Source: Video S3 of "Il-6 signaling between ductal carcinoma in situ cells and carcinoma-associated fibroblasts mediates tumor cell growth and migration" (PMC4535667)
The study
The authors grow human breast ductal carcinoma in situ (DCIS) cells, a pre-invasive stage of breast cancer, in a 3D matrix culture called MAME, alone or with carcinoma-associated fibroblasts, and test what the cytokine IL-6 does in growth and movement.

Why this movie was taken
It shows the tumor cells without fibroblasts, for comparison with a co-culture movie. MCF10.DCIS cells were seeded on a layer of solid Cultrex (reconstituted basement membrane) and covered with medium containing 2 % Cultrex. Live time-lapse on day 5 of an 8-day culture, on a Perkin Elmer UltraVIEW ERS confocal microscope. One panel, greyscale transmitted-light view; no fluorescent marker or drug treatment is mentioned. By this day the cells have grouped into multicellular spheroids, the round bodies in the field. 121 frames; the frame interval, total duration and scale are not given, and no clock or scale bar is visible in the first and last frames.

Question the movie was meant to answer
How do DCIS structures behave in the matrix over time when no fibroblasts are present?

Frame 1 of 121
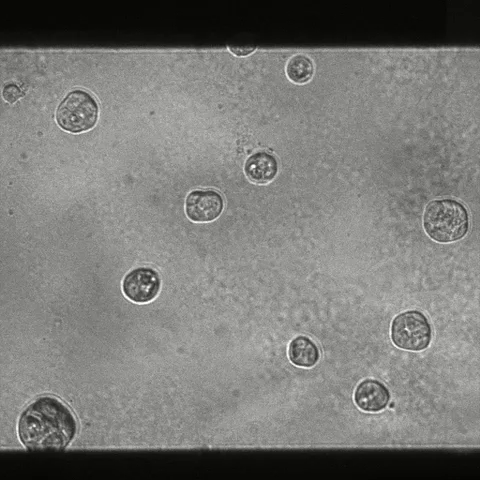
MCF10.DCIS cells are at the stage where each small group has become its own compact spheroid. About a dozen lie scattered through the field, separated by cell-free matrix. In related cultures, such structures grow mainly by division of one or a few founder cells. Cadherin junctions hold the cells together, while integrins grip the laminin-rich basement membrane beneath and around them. Actomyosin tension along the outer surface probably keeps the outlines round and smooth here.

The spheroids differ in size, probably because founder number, division rate and early merging varied. Faint internal boundaries in the larger ones show several packed cells, and none has a clear open lumen, as expected of DCIS-like cells that fill the space a normal acinus would hollow out. The bright refractile spots in some could be vacuoles, lipid or dying cells; transmitted light cannot separate these. One small body with a ragged, granular edge may be a degenerating cell or cluster.

No spheroid shows invasive strands or long protrusions, which fits a pre-invasive state. Without fibroblasts, the tumor cells have only their own signals, including any IL-6 they make. The movie tests whether, on their own, they rotate, migrate, merge or invade; one frame cannot show which.

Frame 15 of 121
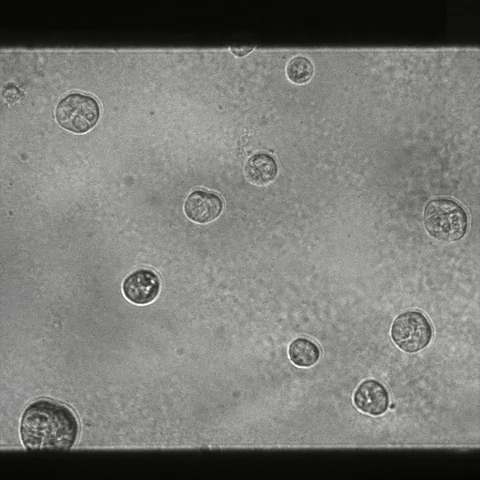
The spheroids are mechanically active but not travelling: each keeps its place in the matrix while its cells change position. In the largest one the visible interior turns clockwise, roughly 3° per frame, which carries the rounded outlines seen at the start out of view and replaces them with a finer pattern. In the upper-left spheroid the contents stream leftward across the visible face as the outline broadens, as expected if it rolls about a tilted axis. The central pair-like spheroid deepens the notch in its surface.

Coherent rotation is documented in mammary acini (PMC4686989). Here, cells probably pull on the basement membrane through integrins while cadherins keep them coupled; cells sliding past one another may add to it. The dark spheroid keeps its spots in nearly the same arrangement, so activity differs between structures.

Bright spots fade in the central spheroid above it, but nearly all spheroids look softer at this frame, so focus explains part of that. None clearly divides, merges or extends invasive strands.

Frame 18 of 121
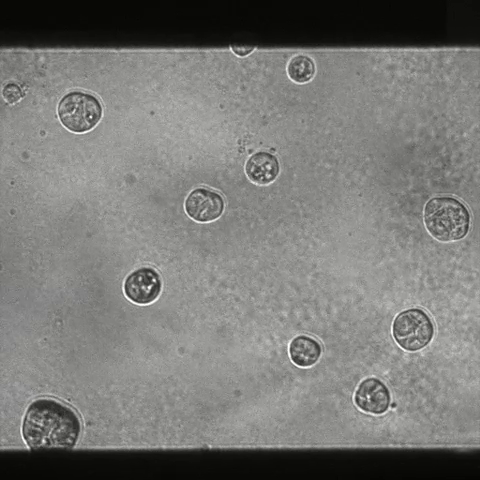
The cells keep moving inside spheroids that hold their integrity, and the surface changes prove reversible. The notch in the central pair-like spheroid, deeper in the last note, is now shallower, so it was neither the start of a split nor a lasting cleft. Cortical actomyosin and cadherin adhesion probably pull the outline smooth whenever cells moving inside it make it bulge. The upper-left spheroid rounds up, and the small ring-like body already present near its right side sharpens into a refractile spot; it is a vacuole or dying cell coming into focus rather than a new structure.

Focus recovers across the whole field here, which also explains why bright spots return in the neighbouring central spheroid. The largest one keeps turning clockwise. The right-hand spheroid above the lower pair shows a branched set of boundaries, from cell sliding, rotation or both. The dark spheroid again keeps its spot pattern, so it remains the least active.

All spheroids and debris shift together slightly, which is field drift rather than migration, and no spheroid sends strands into the matrix.

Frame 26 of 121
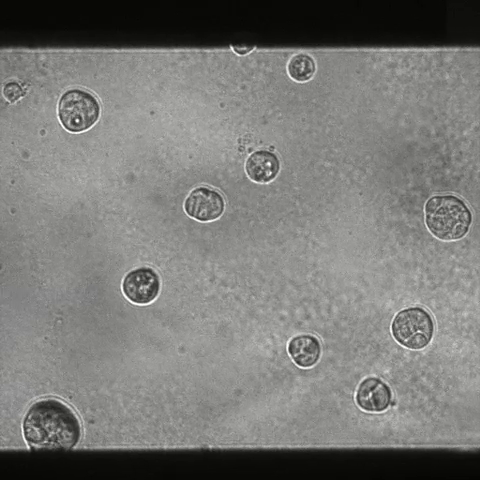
The evidence now favours rotation as part of the motion in at least two spheroids. In the upper-left one, the refractile spot moves steadily from the right side to the lower edge, sweeping about 65° clockwise while its distance from the centre changes little, as if carried around with the cells; one cell crawling past its neighbours could also do this. In mammary acini, cells turn together (PMC4686989), probably by pulling on the basement membrane through integrins while cadherins keep them coupled.

The largest spheroid turns the same way, about 3.5° per frame, as its right outline smooths. The right-hand spheroid above the lower pair turns only slightly and loses its branched boundaries; an arc now outlines a rounded cell at its lower edge. That cell may have turned into view or rounded up before mitosis, but no division is seen.

The dark spheroid's spots gradually rearrange and dim without any net turn, so it is slow rather than inactive, correcting my earlier contrast. All spheroids remain separate and non-invasive.

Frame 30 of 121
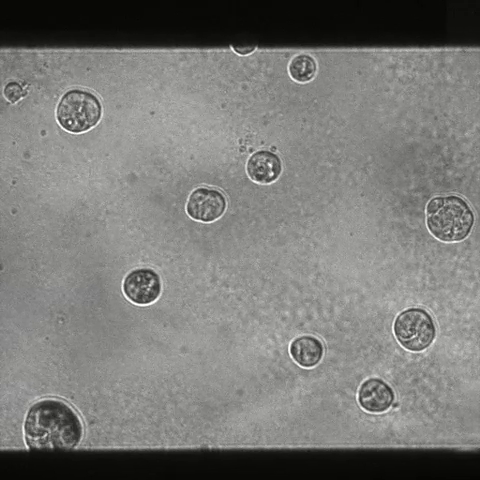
The cells keep circulating inside intact spheroids, and the case for rotation strengthens in the upper-left one. Its refractile spot continues clockwise from the bottom to the lower left, the same direction as before. It also ends farther from the centre, so a simple in-plane turn does not fully explain its path; a tilted rotation axis or cells sliding past one another probably adds to it.

In the right-hand spheroid above the lower pair, the arc around the rounded cell flattens and breaks up, leaving a curved boundary nearer the middle. No paired daughter cells appear, so the cell more likely turned away or changed shape than divided. The largest spheroid gains a sharp internal boundary while its dark cap persists.

At the far right, a rounded cell stands out at the spheroid's shoulder beside a new notch, and the central pair's notch deepens again. Local cortical tension probably lets cells bulge while cadherins hold them in. No spheroid merges, sheds cells or sends out invasive strands.

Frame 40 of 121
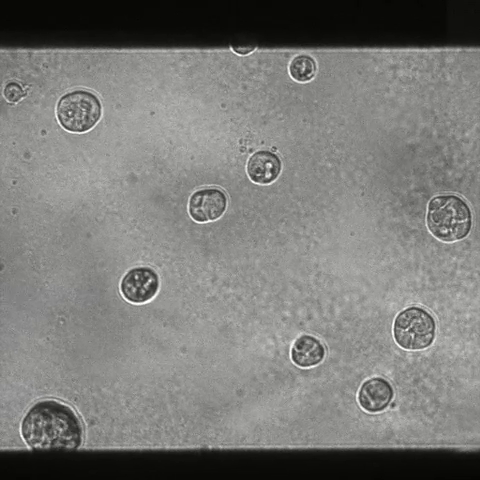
Rotation now has better support in the upper-left spheroid: its refractile spot continues clockwise from the lower left to the left side, then dims and sits nearer the centre. A tilted axis carrying it out of focus would explain this, though cell sliding remains possible. The right-hand spheroid now turns clockwise faster, about 3° per frame, and the right member of the lower pair starts turning the same way at about 2°, while the largest one slows.

The central pair loses its upper notch as a clear internal boundary reaches a new indentation below, so the groove probably follows moving cell contacts. In the far-right spheroid the notch closes, but the shoulder cell stays sharply outlined, so it lies flush with the surface rather than being absorbed. Low in the same spheroid a bright rounded body emerges, perhaps a vacuole or dying cell, and a Y-shaped contact sharpens at its right edge.

The dark spheroid edges slightly leftward while the central pair edges rightward and nearby debris stays put. These opposite shifts are not field drift, but they are a small fraction of a diameter; uneven integrin traction or shape change could cause them. Without fibroblasts, the spheroids still neither merge nor invade.

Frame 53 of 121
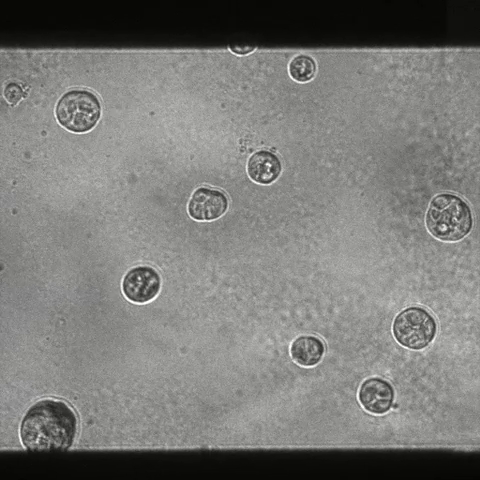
The spheroids keep turning over their internal arrangement without leaving their sites. The right-hand one now turns clockwise most clearly, about 5° per frame, and its boundaries are replaced faster than they can be followed. The largest turns more slowly in the same direction: its cell boundaries sharpen and then give way to a diffuse texture as its right edge draws inward. Its dark cap covers the crown and right side throughout. The other spheroids are also darkest toward that side, so oblique illumination contributes and the cap is a poor marker of cell movement.

The dark spheroid moves partly back to the right as its spots merge into bands, so its earlier leftward shift was probably wobble from uneven traction rather than the start of migration.

The central pair loses its lower indentation and regains a deep upper notch, again suggesting that grooves follow moving contacts. The upper-left spheroid briefly indents on its right side, then smooths as branched boundaries appear. The far-right spheroid's bright rounded body stays low in the spheroid and brightens, so it barely turns here. No division, merging or invasion is evident.

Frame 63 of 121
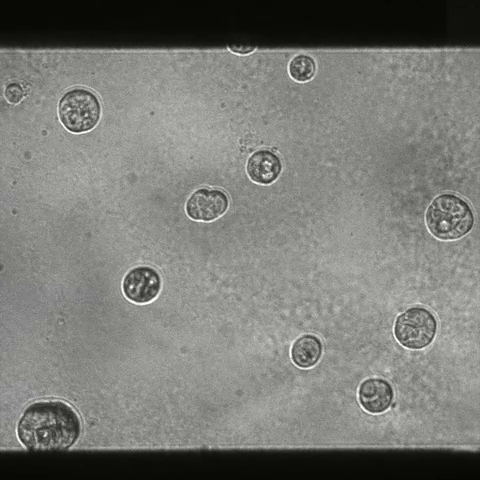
The cells keep turning inside spheroids that stay in place, and the clockwise rotation of the largest one picks up again, to about 5° per frame, as its flanks widen, its crown flattens and sharp cell boundaries reappear. Its dark cap stays over the crown and right side, so the boundaries rather than the cap show the turn. The right-hand spheroid turns the same way at about 7° per frame.

The central pair becomes more clearly two-lobed as its upper notch deepens and a slight lower one appears, but it stays joined, presumably through cadherin contacts. The lower pair also reorganises: the left member becomes oval as its internal boundary tilts and fades, while the right gains a curved boundary. A particle at the edge of that turning right member barely moves, so it is probably held by matrix rather than carried by the cells.

The far-right spheroid's bright rounded body persists, edging only slightly toward the centre, and its interior shows little net in-plane turn. Turning is therefore not shared by all spheroids, which argues against drift or flow of the medium as the cause. No division, merging or invasion is evident.

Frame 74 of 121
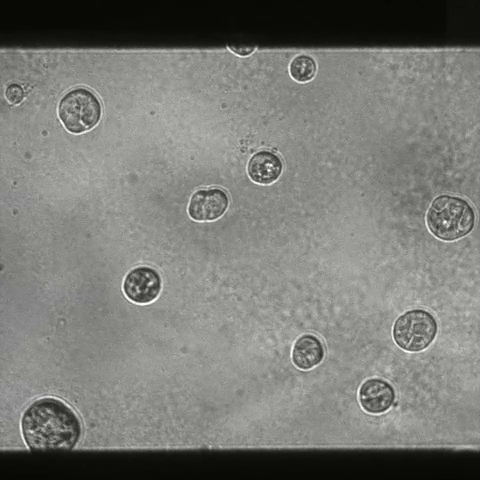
The cells keep circulating inside anchored spheroids. The largest and right-hand ones both go on turning clockwise at about 4-5° per frame. In the largest, the crown peaks and the left flank draws in as sharp internal boundaries give way to a mottled texture; cropping hides the rest. The rate is similar near the centre and near the edge, so the mass turns almost as one body rather than by cells crawling only at its surface.

The upper-left spheroid differs: an arc outlines a rounded cell at the lower right, then gives way to a branched boundary reaching a small bulge at the bottom, while its contents stream leftward across the visible face. That is rolling about a tilted axis more than a turn in the plane, and its slight in-plane turn is now counterclockwise.

The far-right spheroid's bright body remains visible, a little smaller and nearer the centre, as new contours appear around it. The right-hand spheroid smooths its upper-left notch, probably through cortical tension and cadherin adhesion. The central pair stays joined, and no division, merging or invasion is evident.

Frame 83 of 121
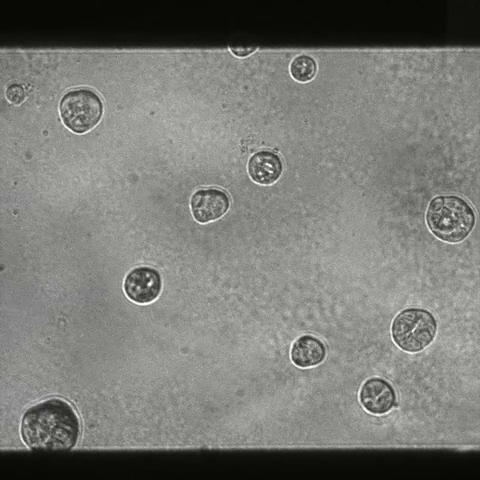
The cells keep reorganising within intact spheroids, and the central pair shows how fluid its shape is. Its two-lobed outline becomes a wedge as the upper notch flattens and the lower-left side extends, so the deepened cleft was again not the start of separation. Cells probably slid past one another under cortical tension while cadherins kept them joined.

The largest spheroid continues clockwise at about 5° per frame: a long oblique boundary sharpens and then breaks into mottled texture, while the left shoulder flattens. The left member of the lower pair turns the opposite way, about 6° per frame counterclockwise. Opposite directions in one field mean that each spheroid drives its own rotation.

The far-right spheroid keeps its bright body, now compact and near the centre, and a small rounded cell is outlined at its upper-left shoulder. Continuous visibility makes this the body seen earlier, so it is a lasting structure such as a vacuole or enclosed dying cell. The dark spheroid largely keeps its spot pattern and shows no net turn. No division, merging or invasion is evident.

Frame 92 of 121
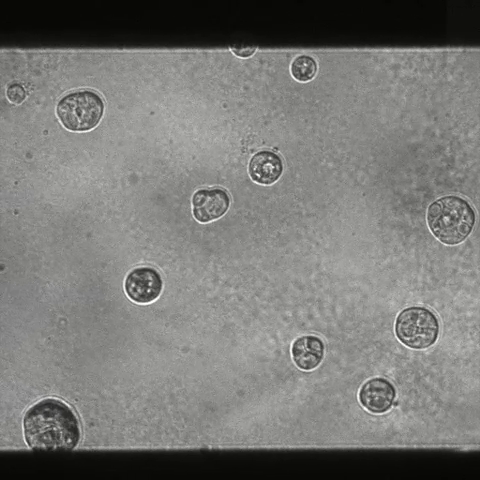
Rotation is now visible directly in the right-hand spheroid: a bright oblique boundary swings clockwise to nearly horizontal over eight frames, 5-6° per frame, with the cells on both sides carried along. As it turns, it moves slightly up and right relative to its neighbours, probably wobble from uneven integrin traction. The largest one turns clockwise at a similar rate as its crown flattens and then peaks again.

Several contacts also come into clear view. The central "pair" regains its upper notch as two rounded cells stand out on its left beside a larger mass, so it holds at least three cells and my two-lobed label was too simple. In the lower pair, the left member lengthens as a Y-shaped junction sharpens, suggesting three cells meeting there.

The far-right spheroid keeps its rounded shoulder cell and its central bright body, and a second rounded profile appears on the opposite side after an oblique boundary fades. Shoulder cell and new profile are too far apart to read as fresh daughters, and vacuoles remain possible. No division, merging or invasion is evident.

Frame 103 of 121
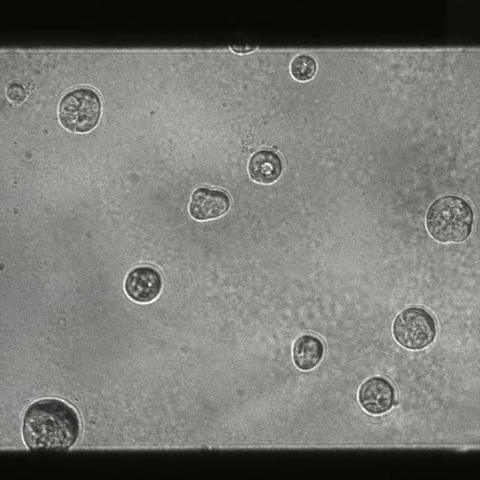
The cells keep circulating inside anchored spheroids, and the contacts that stood out in the last note are carried round and dissolve. In the left member of the lower pair, the Y-shaped junction swings counterclockwise and breaks up within a few frames as the outline narrows to an oval. Its neighbour turns the other way, about 6° per frame clockwise, so adjacent spheroids rotate independently.

The far-right spheroid, which had hardly turned, now begins a slow clockwise turn of about 2° per frame. It loses both rounded profiles and gains a small basal notch, while its central bright body edges upward; the profiles probably turned out of view, and no division explains them.

The right-hand spheroid slips back left as its crossed boundaries become curved, which supports wobble over migration. In the largest, which also keeps turning clockwise, the crown rounds off while curved cell boundaries appear under the right shoulder and then blur.

The spheroid beside the central cluster hardly turns. Its bright bodies, long held right of centre, now form one ring-like body near the middle as surrounding spots fade; it may be a vacuole, dying cell or tiny lumen. No merging or invasion is evident.

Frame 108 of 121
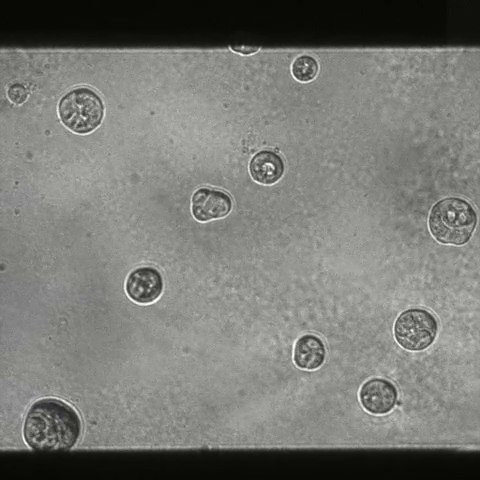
The far-right spheroid is now clearly turning clockwise, close to 4° per frame. A straight boundary appears across its middle, then curves over the next few frames into an arc beneath an upper region holding two bright bodies. The inner one is the body that sat near the centre before, carried round; the outer one becomes larger and clearer beside it. The arc could be a cell wrapping around a neighbour or a large vacuolated cell turning into view; the bodies could be vacuoles, small lumens or enclosed dying cells. They do not separate like daughter cells, so division is unsupported.

The upper-left spheroid rounds up as its boundaries become roughly radial while turning counterclockwise at about 6° per frame, the reverse of its early clockwise motion. Several cells seem to meet near its centre in this plane, with no lumen evident there. In the lower pair, the left member's crosswise boundary sharpens, then tilts and branches as its left edge flattens, while the right member turns clockwise and its Y-shaped junction fades. Its edge particle stays put, so the cells turn against a fixed matrix. The small shared shift is drift; no merging or invasion is evident.

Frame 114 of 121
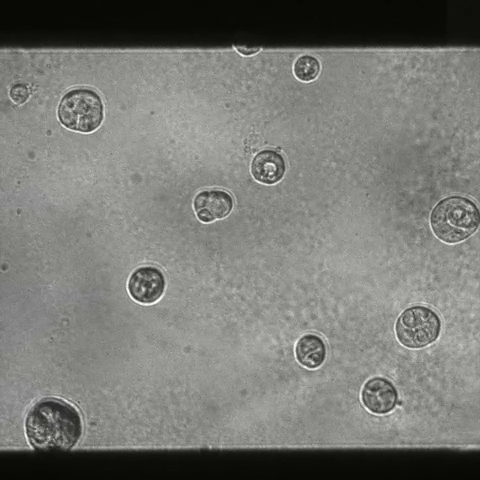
The cells keep turning inside anchored spheroids. In the far-right one, still moving clockwise at about 4° per frame, the arc tilts into an oblique boundary and the basal notch smooths. The inner bright body stays distinct, inside a rounded profile, while its partner is carried toward the right edge and becomes less distinct there. An enclosed cell or a persistent vacuole remains possible for either.

In the central cluster, a small cell at the lower left becomes sharply outlined while the two-cell pattern above it fades and the upper notch shallows. A cell sliding or turning into view explains this better than division, since no mitotic sequence is visible.

The right-hand spheroid, also turning clockwise, replaces its curved boundaries with several rounded cell profiles as it edges upward relative to its neighbours, again like wobble. The upper-left one continues counterclockwise and loses its radial pattern within a few frames, and the right member of the lower pair regains a Y-shaped junction, so these contact patterns are transient views of turning cells. In the largest, curved boundaries break into mottled texture beneath the persisting dark cap. No merging or invasion is evident.

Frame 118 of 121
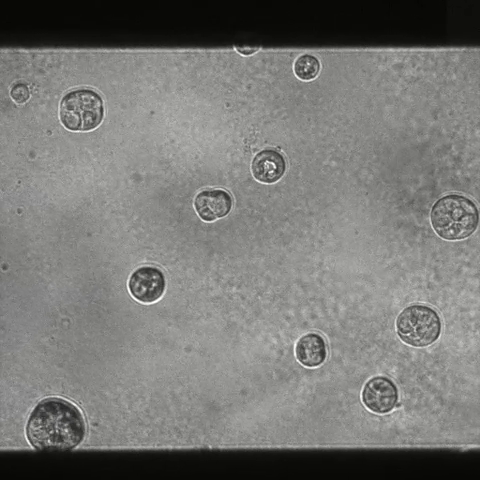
The cells keep circulating inside anchored spheroids, and in several the contacts now converge near the middle. The far-right one, still turning clockwise, replaces its oblique boundary with spokes between several cells; its inner bright body, now paler and rounder, has a second pale body beside it and a small bright one below, so these are structures carried with the cells.

The upper-left spheroid sharpens into roughly four compartments as its outline squares off, while it turns counterclockwise at about 4° per frame. Cells being carried round probably bring their contacts upright in this plane.

In the largest, an oblique boundary sharpens, opens into a star of contacts and blurs, while the dark cap breaks into speckled texture and the right flank widens. Its clockwise turn continues at about 3° per frame, with cell reshuffling or a tilted axis on top.

The central cluster's small lower-left cell loses contrast as the upper notch deepens slightly, so it is sliding inward or turning away. The neighbouring spheroid's central bright body persists but becomes irregular, so it is deformable or seen from a new angle. The dark spheroid changes little. No division, merging or invasion is evident.

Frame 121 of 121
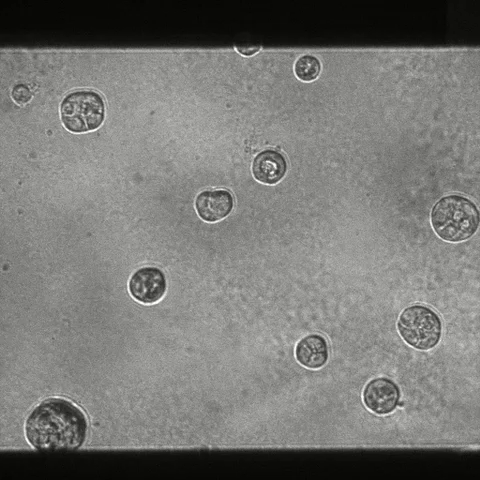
Without fibroblasts, the tumor cells end the movie as they began it: mobile inside separate spheroids that neither merge nor send strands into the matrix. Several are still rotating, the right-hand and largest ones clockwise and the upper-left one counterclockwise, so each turns on its own. In the lower pair, the left member rounds up as a Y-shaped junction emerges, while the right member turns clockwise and loses its own; its edge particle still stays put.

In the largest spheroid, the star of contacts breaks into curved, mottled texture beneath the dark cap. The right-hand spheroid lengthens obliquely, and the central cluster smooths its lower indentation while keeping its upper notch. Cortical tension and cadherins probably limit such deformations.

The upper-left spheroid keeps its compartments while they tilt counterclockwise together, as neighbours moving as one body would. The dark spheroid shows no such turn. The cells are therefore motile but confined, much of their motion being rotation in place; IL-6's contribution, and what fibroblasts would change, cannot be judged from this movie alone.

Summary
MCF10.DCIS cells live here as compact, separate spheroids in reconstituted basement membrane. Cadherin junctions probably hold the cells together, integrins grip the matrix, and cortical actomyosin rounds the surface; none of these is labelled. No frame interval is given, so rates are per frame.

Many spheroids rotate in place. The largest and the right-hand one turn clockwise for nearly the whole movie, averaging about 4° per frame, so each completes more than one turn. Their inner and outer cells turn at similar rates, close to rigid rotation. The right member of the lower pair turns clockwise from about frame 30 and the far-right spheroid from about frame 92. The left member reverses more than once. The upper-left one rolls about a tilted axis: a refractile spot crosses its face clockwise from frame 17 to 40, and after frame 92 it turns counterclockwise. The dark spheroid and the one beside the central cluster hardly turn. The central cluster changes from notched to two-lobed, wedge-shaped and three-lobed without splitting, so cells also slide. Y-shaped and radial contacts form and dissolve as they are carried round.

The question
Without fibroblasts, the DCIS structures remain separate, rounded and non-invasive, and many rotate where they sit. Frames 1 and 121 show the same spheroids at the same relative sites. Most net displacement is shared drift, and the remaining small shifts look like wobble. No merging, invasive strand or clear division was seen. The legend of the co-culture movie also describes rotating tumor spheroids, so rotation does not require fibroblasts.

The movie answers the question clearly for this field and period, but only partly for the whole culture, because duration, scale and depth are unknown. It cannot show what fibroblasts or IL-6 change; that needs the co-culture and IL-6 blockade.

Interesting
First, neighbours rotate in opposite directions or not at all, so each spheroid drives its own turn; drift or flow of the medium would move them together. Coherent rotation is documented in mammary acini (PMC4686989). I am confident of the rotation, less so of exact rates, because one plane hides tilted axes. Volumetric imaging of labelled nuclei with integrin, cadherin or myosin inhibition would test the mechanism.

Second, two spheroids hold lasting bright bodies. The far-right one keeps its body from about frame 32 to 121 as it moves from the base to the centre and is carried round; a partner is clear by frame 106. The one beside the central cluster keeps bright bodies from about frame 20, which become a ring near its middle by frame 103. They could be small lumens, vacuoles or dying cells. A caspase-3 reporter, a membrane dye and GM130 staining would distinguish these.

Third, five spheroids widen by about 6-11% in projected area between frames 20-30 and 111-121, while the dark one does not. This may be slow growth, but flattening, turning or focus could contribute, so confidence is low. Volume measurement and a proliferation label would test it.

